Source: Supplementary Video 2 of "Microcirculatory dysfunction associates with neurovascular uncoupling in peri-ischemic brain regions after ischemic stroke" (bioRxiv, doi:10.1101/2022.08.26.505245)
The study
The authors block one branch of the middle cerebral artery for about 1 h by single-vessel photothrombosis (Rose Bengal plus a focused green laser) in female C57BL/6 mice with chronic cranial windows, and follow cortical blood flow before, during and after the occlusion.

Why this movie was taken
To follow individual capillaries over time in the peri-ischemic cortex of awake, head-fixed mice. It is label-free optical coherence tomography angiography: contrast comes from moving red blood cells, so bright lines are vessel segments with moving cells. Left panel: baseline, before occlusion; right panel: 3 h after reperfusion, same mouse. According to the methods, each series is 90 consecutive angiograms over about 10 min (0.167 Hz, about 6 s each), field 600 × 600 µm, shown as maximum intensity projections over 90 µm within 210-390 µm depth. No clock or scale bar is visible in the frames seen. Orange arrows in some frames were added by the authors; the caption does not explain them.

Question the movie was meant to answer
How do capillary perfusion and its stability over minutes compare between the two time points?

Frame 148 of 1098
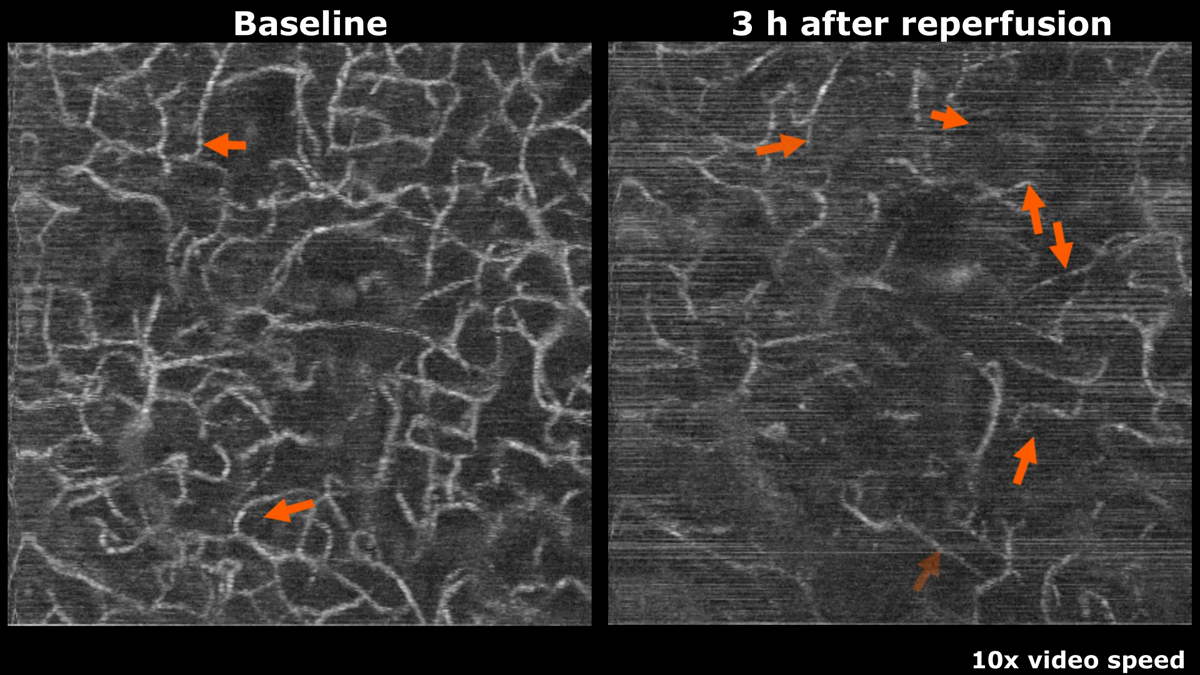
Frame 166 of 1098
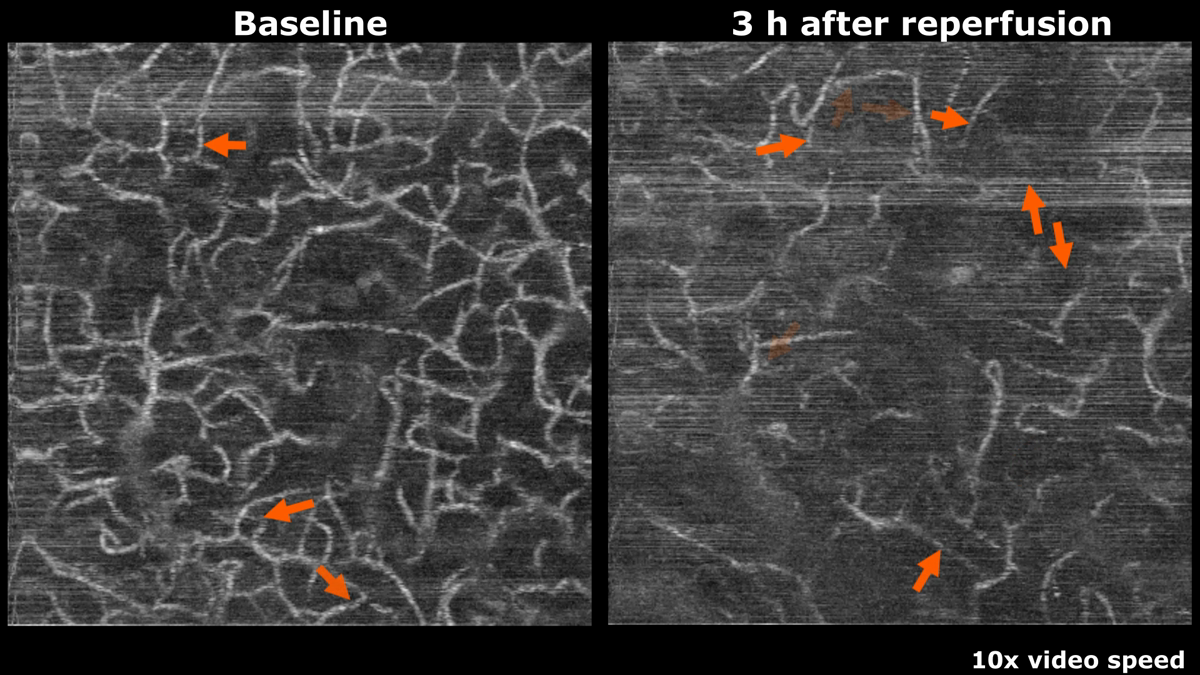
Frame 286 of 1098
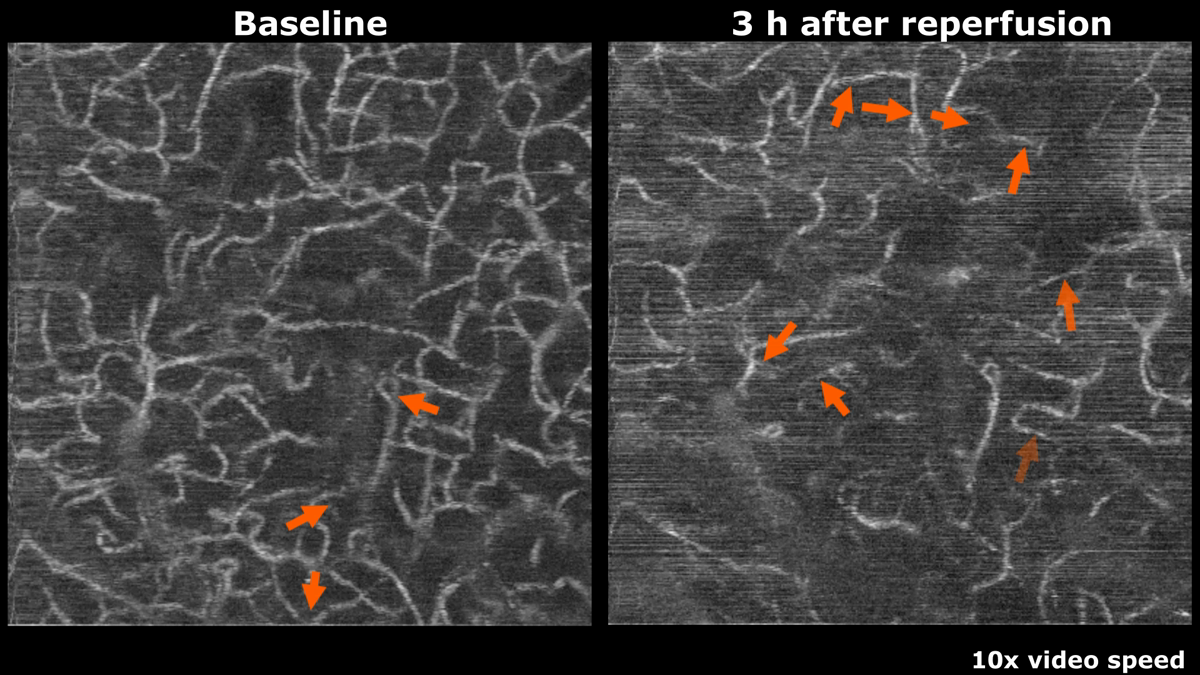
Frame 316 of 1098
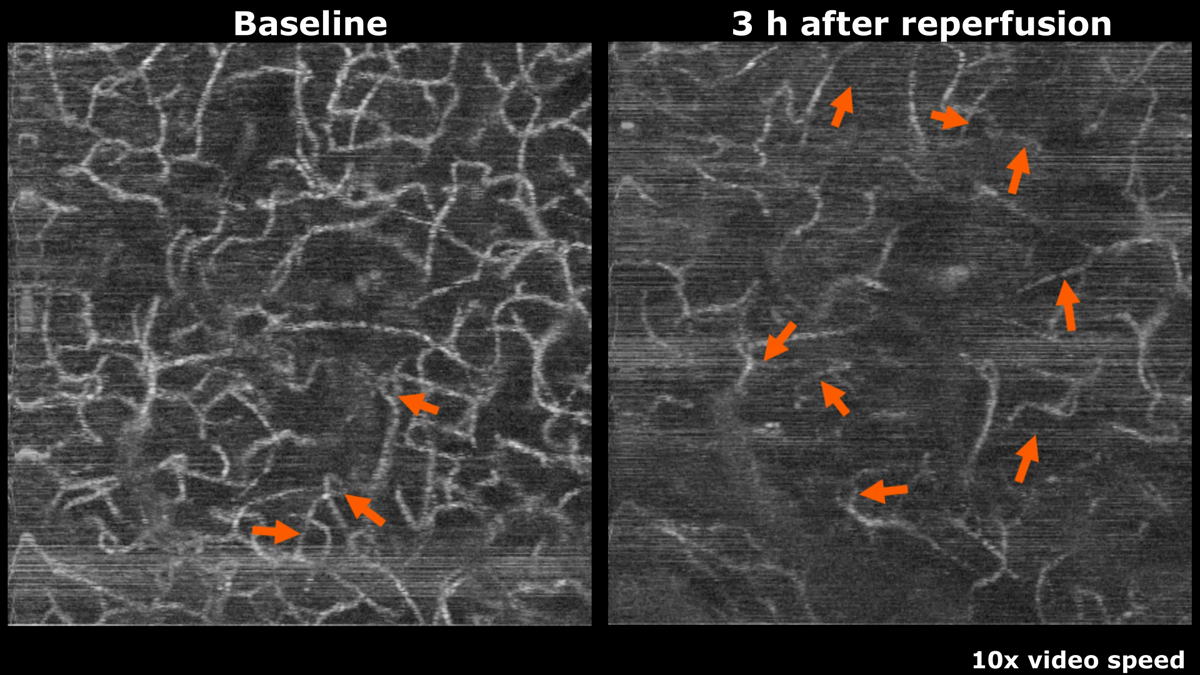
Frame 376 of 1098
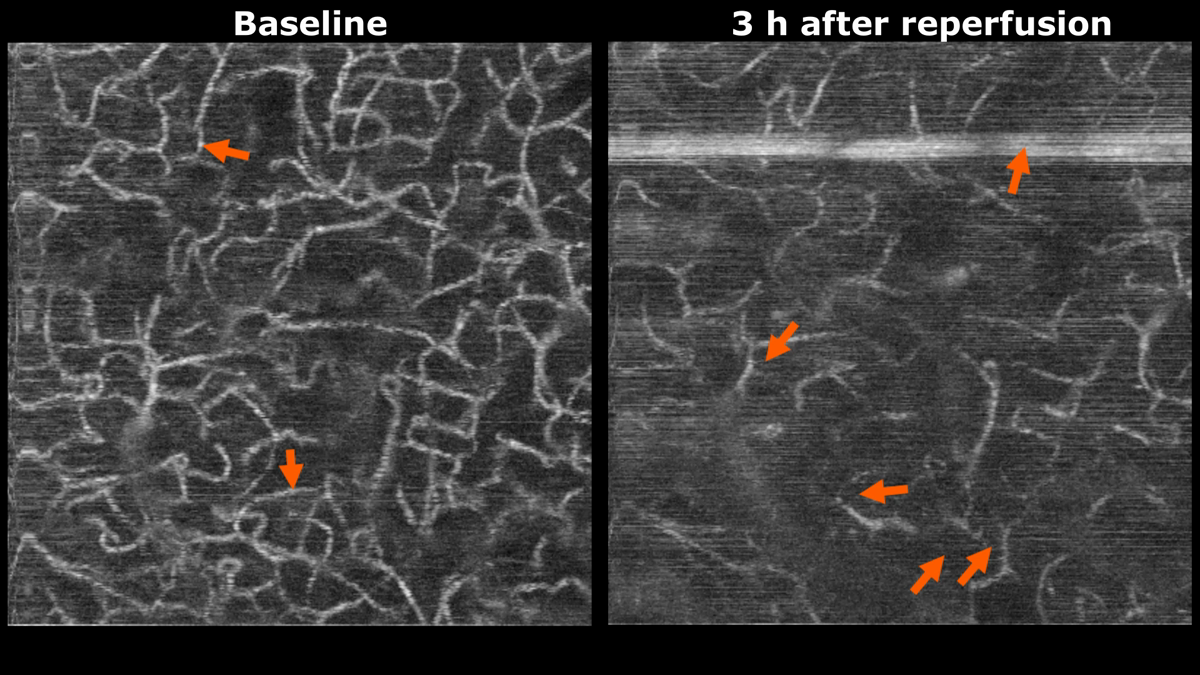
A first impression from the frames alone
Two outlets of one junction behave like a flip-flop: cells take the long oblique capillary or the bent branch's upper link, rarely both. In the sheets the oblique carries cells at about 94, 148, 249-286, 316, 391-405, 592, 654-673, 716, 903 and 1058-1066, usually with the bent branch's upper link absent or weak. The upper link is clear at about 156-187, 374, 467, 721-747 and 796-886, when the oblique is dark. In some views both are dark (312, 996), and 218 and 343 are ambiguous. The notes rejected exchange between the oblique and the distant arch, but did not test this sibling pair over the whole movie. Independent random plugs would not favour exclusion. Plugs moving between the two mouths could produce it. So could a diverging junction where cells follow the faster daughter and raise its resistance; network theory predicts such switching. If real, some 'stalls' are routing states rather than occlusions, and the 70 s stall of the oblique is the other state of the switch.

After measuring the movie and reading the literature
No flip-flop between two capillary branches after stroke
In one reperfused mouse brain, a capillary stops and restarts its blood-cell flow abruptly, but the branch beside it usually carries cells either way, so the apparent switching between the two came from which frames were looked at.

First, the limits. This is one vessel pair in one mouse. Depth, flow direction, red-cell flux and leukocytes cannot be read from the movie, and no other movie shows capillaries.

The claim was that cells leaving one junction, three hours after reperfusion, take either a long oblique capillary or the upper link of a bent branch, rarely both. The movie holds 73 distinct angiograms. I masked the arrows, registered the images and measured each segment against its flanks; 68 are free of motion bands at the pair.

The oblique is truly stop-and-go: on in 40 of 73, with one silent run of 12 angiograms. The sibling does not alternate with it. Both carry cells in 36 of 68 angiograms, against 35.8 expected and 35.1 after circular shifts; oblique only in 2, link only in 28, neither in 2. Link contrast is 12.2 with the oblique on and 13.8 with it off (p 0.18). Link and oblique move oppositely at 10 of 20 transitions. A link dark in half of the oblique-on angiograms would have been caught 99% of the time, in 30% of them 75%. At baseline the same two segments are on together in at least 63 of 73 angiograms.

The stills misled by selection. In the cited frames the link differs (7.9 v 17.4, p 0.003); in the rest it does not (13.3 v 13.6, p 0.72).

The vessel that seems to supply the junction dims when the oblique is silent, in both halves of the movie and at 13-15 of 18 transitions, while the link's far end and nearby vessels do not change. Re-routing a constant supply should leave the parent alone. I infer that a stall lowers throughput along one serial path; the cause of the stall is untested.

Evidence against me: the link is slightly brighter with the oblique off in all nine traced measures, one unsubtracted measure is significant (5.8 v 10.7, circular p 0.014), and the second half alone gives p 0.06. Nearby background shifts the same way but by less. A small redistribution is therefore not excluded. In angiograms 21 and 65 both branches are below threshold, but a faint feeder also occurs when the link is lit, so a shared upstream stop is not shown.

The source paper reports intermittent stalling, plots it by segment and shows stalls this long. Coupled daughter flows are known from simulation, and alternation at junctions from chemotaxing neutrophils. Nothing new is established here.

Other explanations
1) Flip-flop from plugs moving between two mouths, or routing feedback. For: the cited stills. Against: link also on in 36 of 38 oblique-on angiograms; circular p 0.83; opposite movement at only 10 of 20 transitions. 0.03.
2) Weak redistribution into the link when the oblique stalls. For: consistent small sign in nine specifications; unsubtracted p 0.014. Against: no background-subtracted version is significant; background shifts in part; the parent dims. 0.2, and it would be ordinary haemodynamics.
3) Shared upstream stops. For: angiograms 21 and 65 have oblique and link both below threshold and a faint feeder (3-4). Against: the feeder is equally faint in 11, 25 and 26 (-3, 0, 7) where the link is present, so a faint feeder does not identify a shared stop. At most 2 of 68.
4) Display or motion artefact makes the oblique vanish. Against: it vanishes alone among vessels on the same rows with arrows and bands masked. <0.05.
5) Overlap in projection, no junction. Against: co-termination at baseline and 3 h. Not resolvable in a 90 µm projection. 0.1.

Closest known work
PMC6750893 (opened, passages), nearest for the proposed mechanism: simulated daughter velocities at a divergent bifurcation are negatively correlated through alternating red-cell distribution. Same: sibling coupling. Different: simulated velocity fluctuation about balance, not on/off states; no exclusion here.
PMC7220926 (opened, passages): in mouse liver and lymph node, 72% of consecutive neutrophils took alternate branches, v 50% expected. Same: alternation at a junction. Different: chemotaxing neutrophils, not red-cell perfusion.
PMC10495839 (opened, passages): two-photon stall detection at 0.57 Hz; says predicted upstream and downstream effects of stoppages exist. Same: transient stalls and the expectation that neighbours on the path change. Different: method; no sibling exclusion in the passages read.
Erdener 2021 (cited by the source; not opened): penumbral stalls reduced by targeting Ly6G.
Left as new: nothing established.

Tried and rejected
First link trace overlapped the junction (rho -0.14, p 0.26); the second sat about 1.5 px off centre (7.1 v 7.3); both replaced by a row-by-row trace. Unsubtracted link intensity looked significant but nearby background shifted too. The feeder and parent comparison was repeated without motion-banded rows, by halves and at transitions. The first baseline link trace missed the vessel and was redone. Shared upstream stops: weakened, because the feeder is also faint when the link is present. Video 1 cannot test this.

